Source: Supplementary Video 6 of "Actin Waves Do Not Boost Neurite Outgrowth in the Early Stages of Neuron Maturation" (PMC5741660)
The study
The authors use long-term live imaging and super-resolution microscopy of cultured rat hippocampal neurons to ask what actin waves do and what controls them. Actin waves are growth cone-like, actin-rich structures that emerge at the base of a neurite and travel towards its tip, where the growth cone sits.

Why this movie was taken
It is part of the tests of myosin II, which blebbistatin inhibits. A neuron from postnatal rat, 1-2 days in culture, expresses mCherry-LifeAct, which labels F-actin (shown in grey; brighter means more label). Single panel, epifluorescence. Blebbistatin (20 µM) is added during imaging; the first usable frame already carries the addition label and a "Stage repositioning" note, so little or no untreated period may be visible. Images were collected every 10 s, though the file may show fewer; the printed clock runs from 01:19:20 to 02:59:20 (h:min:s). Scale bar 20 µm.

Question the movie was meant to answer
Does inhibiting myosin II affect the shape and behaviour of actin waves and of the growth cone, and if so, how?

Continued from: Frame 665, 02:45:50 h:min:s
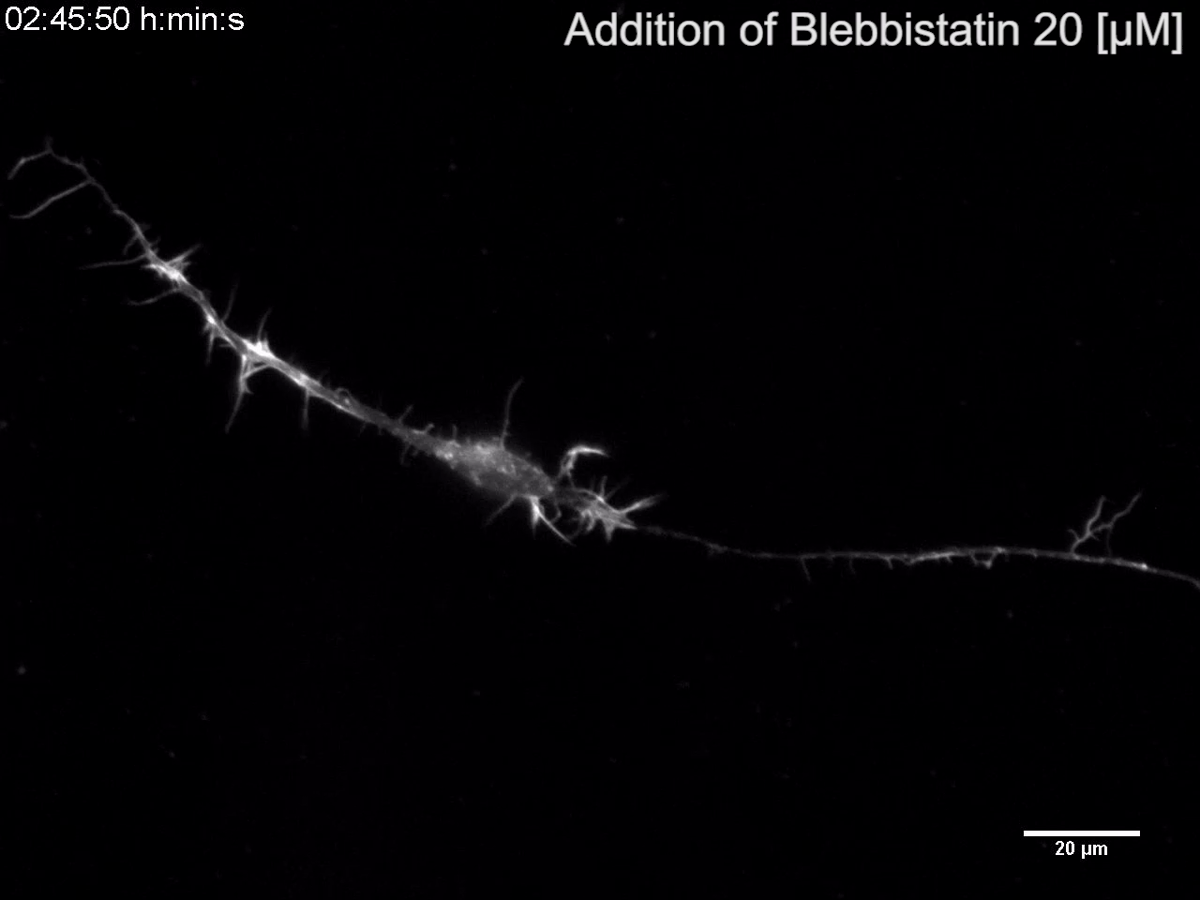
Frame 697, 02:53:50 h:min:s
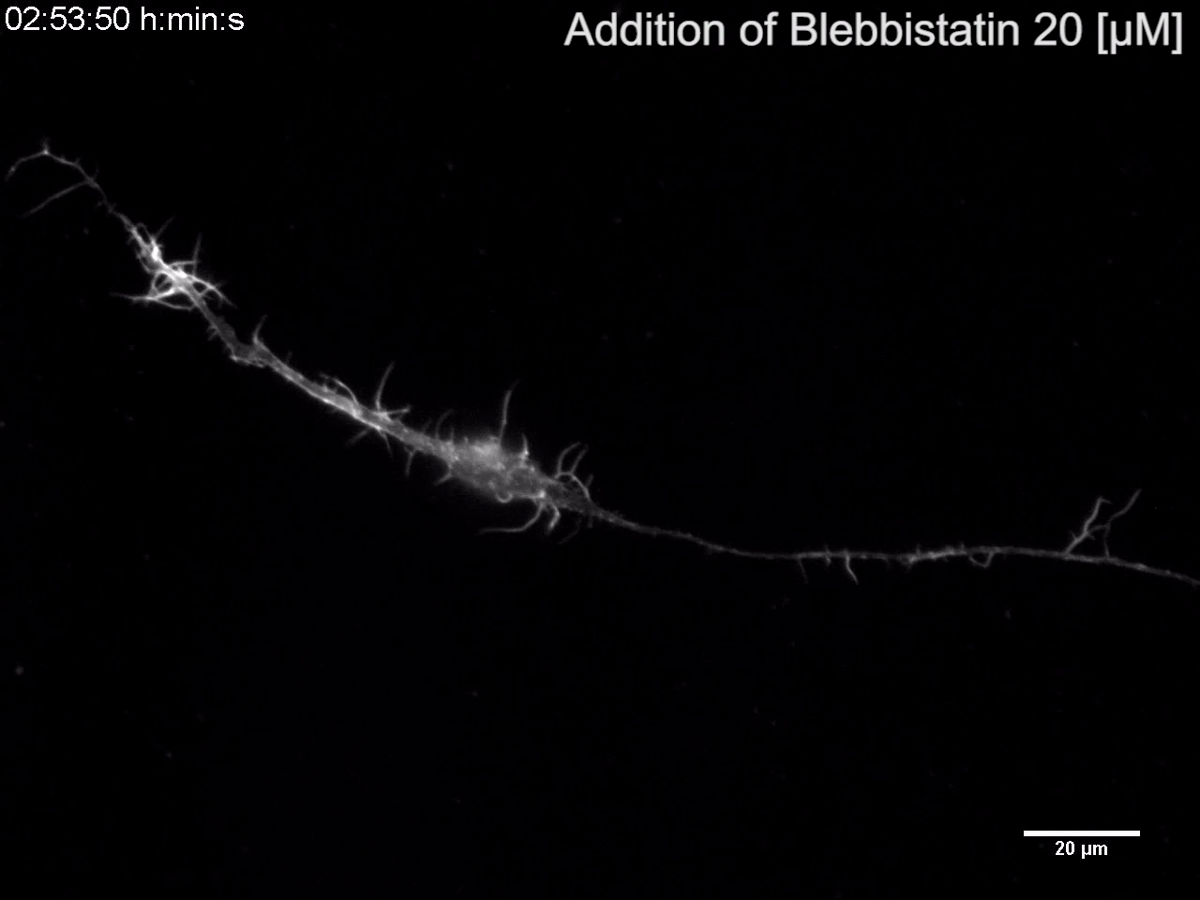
The fifth actin wave catches the fourth and merges with it. The fifth travels about 18 µm in 7 min (roughly 2.5 µm/min) while the fourth stays almost in place; parallel F-actin bundles bridge them, then condense into one body. That body ends as a tangle of curved filopodia with F-actin reaching several micrometres toward the fork. Gathering this late again points to crosslinking or residual myosin II, while the curved bundles fit low tension. The main tip does not advance and the side branch shortens slightly.

Behind them, a probable sixth wave starts: F-actin builds up where the shaft leaves the soma, then draws out over about 2 min into bundles whose front lies 10-15 µm further tipward. This is mainly bundle extension; dense foci appear along it but do not last as a compact travelling core.

Where the soma meets the long process, the candidate wave fails. Its F-actin narrows into an outward-pointing wedge, slips back and fades, leaving curved filopodia. Initiation thus continues, but under blebbistatin productive waves form only on the shorter neurite, although the long process launched them before the drug.

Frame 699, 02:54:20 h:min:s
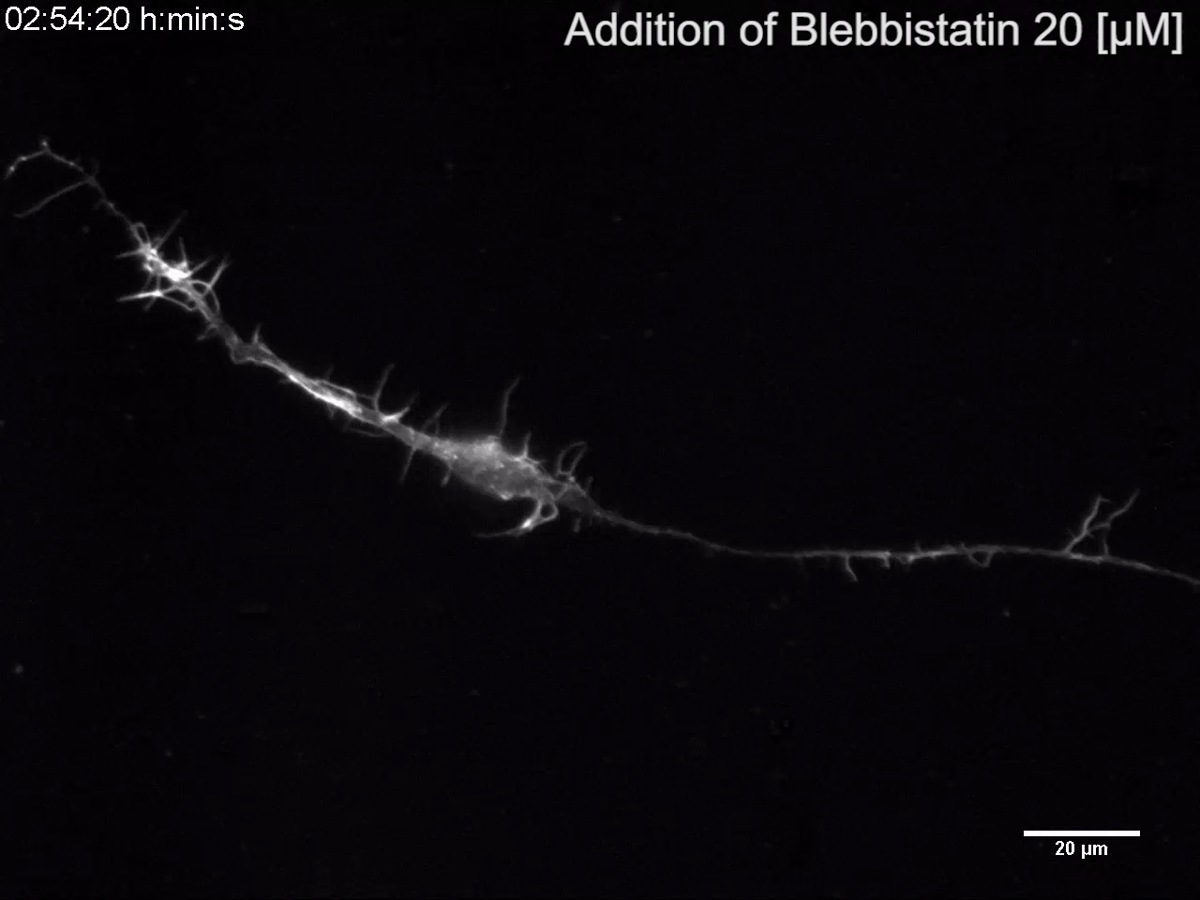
The neuron's probable sixth wave begins to gather into a compact body. Over these 30 s its loosely parallel bundles condense into a brighter rod of F-actin about 10-12 µm long, whose densest part lies roughly 3 µm further tipward while its front hardly moves. This supports a true wave, but travel still has to be shown. Slightly sharper focus may add to the brightening. A side bundle now runs beside the shaft, the alignment that preceded travel in earlier waves.

The merged wave pauses: its F-actin concentrates into dense foci without advancing, its leading bundles draw into a small loop, and curved filopodia arch behind it. The side branch regains about 2 µm while the main tip holds, so tip extension is again not tied to wave advance.

Under the soma, two curved filopodia come together into a closed loop with a dense F-actin node, probably by contact or bundle zippering. Such lateral gathering probably needs crosslinkers more than myosin II, if inhibition is effective.

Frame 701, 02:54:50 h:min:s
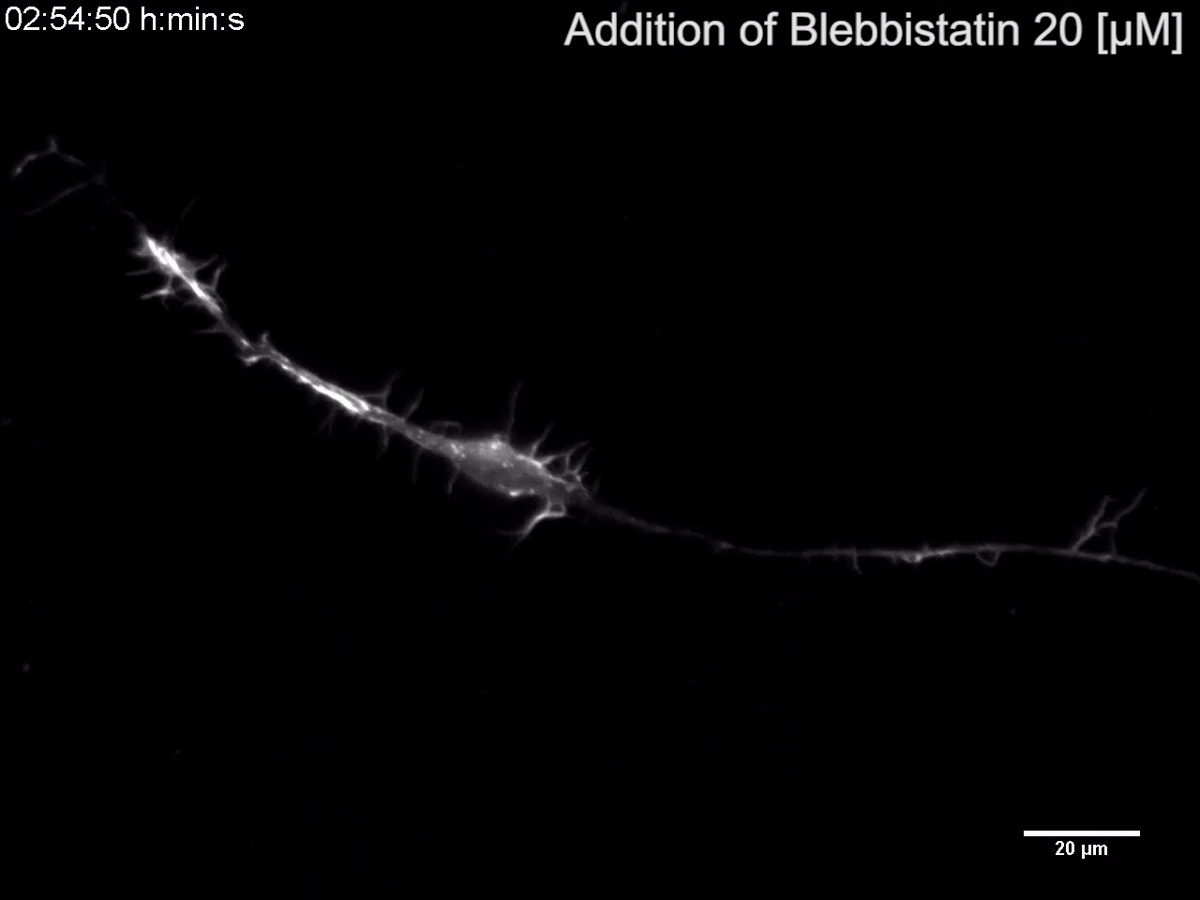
Both F-actin bodies on the shorter neurite align their bundles with the shaft, without clear forward travel. The merged wave changes from a tangle of arched filopodia and dense foci into parallel bundles about 15 µm long. Its front holds its place once the small shift of the whole cell is discounted. Bundles probably zipper together or swing onto the shaft, which needs crosslinking more than myosin II if inhibition is effective. Focus has moved upward, sharpening the soma's puncta and dimming the tips, so some filopodial loss, and some of the new alignment, may be optical.

The probable sixth wave's side bundle is no longer separate from the shaft and its rod resolves into bright parallel bundles reaching perhaps 2 µm further tipward, while the spiky patch behind it disperses. This still falls short of proven travel.

Under the soma, the filopodial loop tightens and its dense node spreads into a bundle. At the long process's base, another loop opens into branched filopodia, so looping there again proves reversible.

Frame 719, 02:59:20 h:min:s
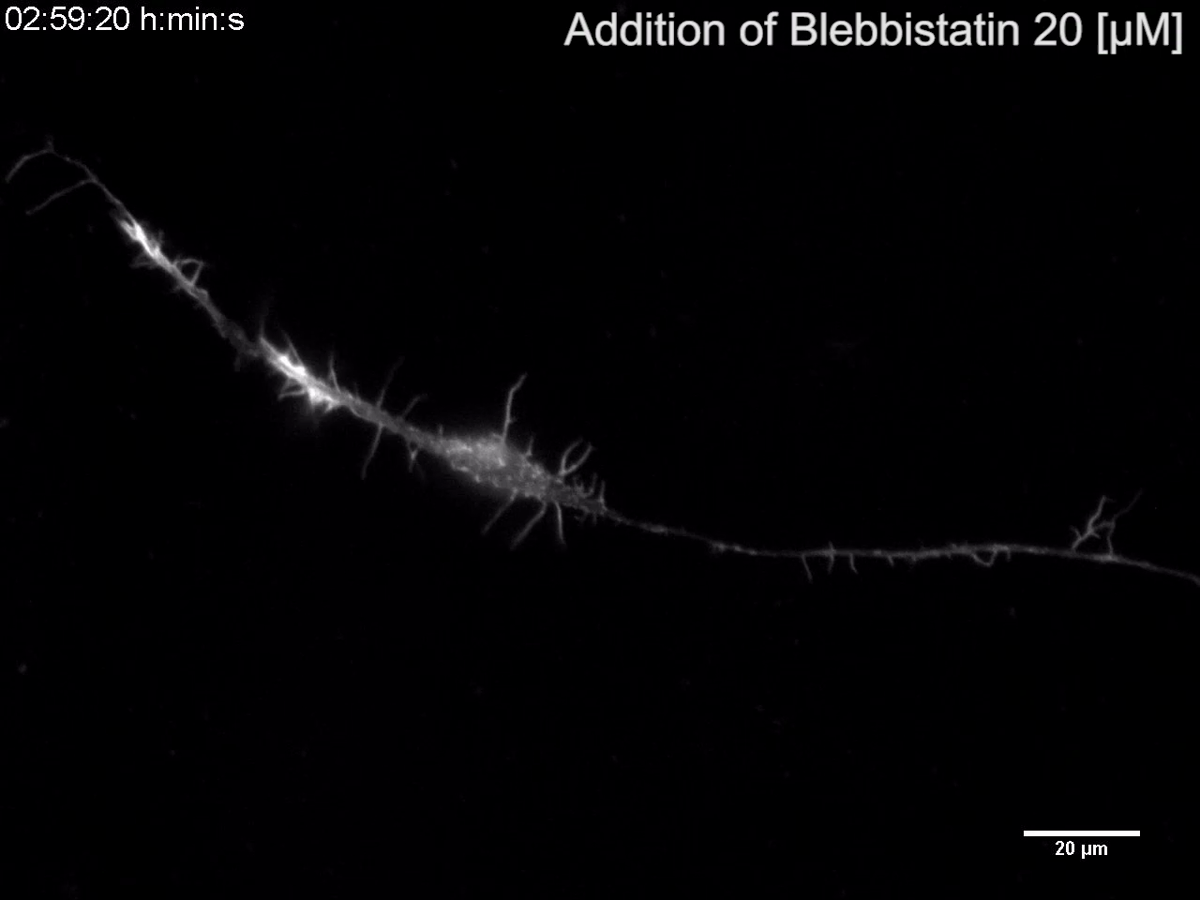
The sixth actin wave is now supported as a travelling wave: F-actin first collects at the rear of its bundles, then over about 2 min its dense core moves roughly 8 µm tipward and bursts into a compact cluster of stiff filopodia. Its front hardly moves, so this is core travel more than net advance. The merged wave creeps about 4-5 µm toward the fork while narrowing and leaving a filopodial loop behind. The main tip may gain 1-2 µm, but the side branch does not lengthen.

Under the soma, the tight loop resolves into three separate, straight filopodia, so low tension does not lock bundles into curls, though refocusing toward the substrate also makes tips clearer.

Almost two hours after blebbistatin was added, wave initiation, travel and regathering persist, suggesting that none strictly needs full myosin II activity. Compared with this cell before the drug, though, waves are more open and drawn out, the dense growth cone is gone, leaving a thin fork, and no wave travels along the long process. Myosin II probably helps gather actin into the compact cone and paw-like waves, although a single cell without vehicle control cannot exclude effects of time or light.

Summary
Untreated, the neuron has a dense, club-like growth cone on its shorter neurite and sends compact, paw-shaped actin waves along both processes, probably by tip-biased polymerisation and rear disassembly. On the shorter neurite they start about 12-24 min apart and travel at about 2 µm/min; the tip draws back 5-12 µm as a wave nears, then regrows once wave and cone fuse, with little net gain in 67 min. One wave on the long process travels over 80 µm.

Blebbistatin is marked from 01:06:50. Waves keep starting on the shorter neurite, at about 01:07, 01:30, 01:52, 02:11, 02:30 and 02:52, and move in steps: pausing, splaying, recompacting, and once slipping back about 10 µm (02:45:50). The fifth merges with the fourth by 02:53:50. The tip lengthens about 38 µm by 01:52:20 without clear drawing back, then stalls, and the growth cone thins to a sparse fork. F-actin still gathers at the base of the long process, but no wave departs.

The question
Yes for shape, as far as one cell can show. The growth cone is effectively abolished: it stretches within about 10 min (01:14-01:19), recovers a small fan as the first wave arrives, then fades, its F-actin relative to the soma falling to about a sixth by 02:07:50 and a tenth after 02:18. Other cells under normal conditions keep growth cones for hours. Waves lose much of their growth cone-like form: they become more open and drawn out, with long, splayed or curled filopodia, though they can briefly recompact (02:18:50).

Wave initiation, travel and recompaction persist for 112 min, so none appears strictly to need full myosin II activity. Speed over a whole journey may fall slightly, from about 2 µm/min in two untreated waves to 1.8 and then 1.5 µm/min. Wave frequency on the shorter neurite does not clearly change. Myosin II thus probably shapes waves and maintains the cone rather than propelling waves. Some protrusions curl before the drug, so curling alone is no measure of inhibition. Without vehicle, washout or proof of inhibition, time and light remain possible causes.

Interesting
Before the drug the tip retracts as each of two tracked waves nears; afterwards it extends while the first wave is still on its way. Elsewhere, tips retract as a wave leaves the soma and grow when it arrives (PMC5372798), and a blebbistatin derivative abolishes retraction triggered by Rac1 activation at the soma (PMC13538037). Loss of myosin tension could therefore explain both the missing retraction and the early outgrowth. Confidence is moderate, from few waves in one cell. Test it by tracking tips and waves in many neurons through drug, vehicle and washout.

Later waves reach the tip, yet no dense cone re-forms and outgrowth stops after about 45 min of drug. Delivered actin may disassemble unless myosin II gathers it; poor adhesion, light damage or normal stalling could also contribute. I am confident of the timing, not the cause. Test it by imaging myosin II and adhesions with LifeAct.

The long process launched waves before the drug but only failed starts after about 01:10, although starts there sometimes stalled earlier too. Blebbistatin may block departure from that base, or the process may simply have matured. Rac1 activation at a neurite base can start waves (PMC4805541), so photoactivating Rac1 there with and without blebbistatin would test this.

Waves on the shorter neurite start nearly regularly, about 20 min apart, under the drug. In two-neurite cells the mean interval per neurite is about 29 min, and actin material accumulating to a threshold has been proposed as the timer (PMC5372798). Regularity from five intervals is only suggestive; automated intervals from many cells would test it.

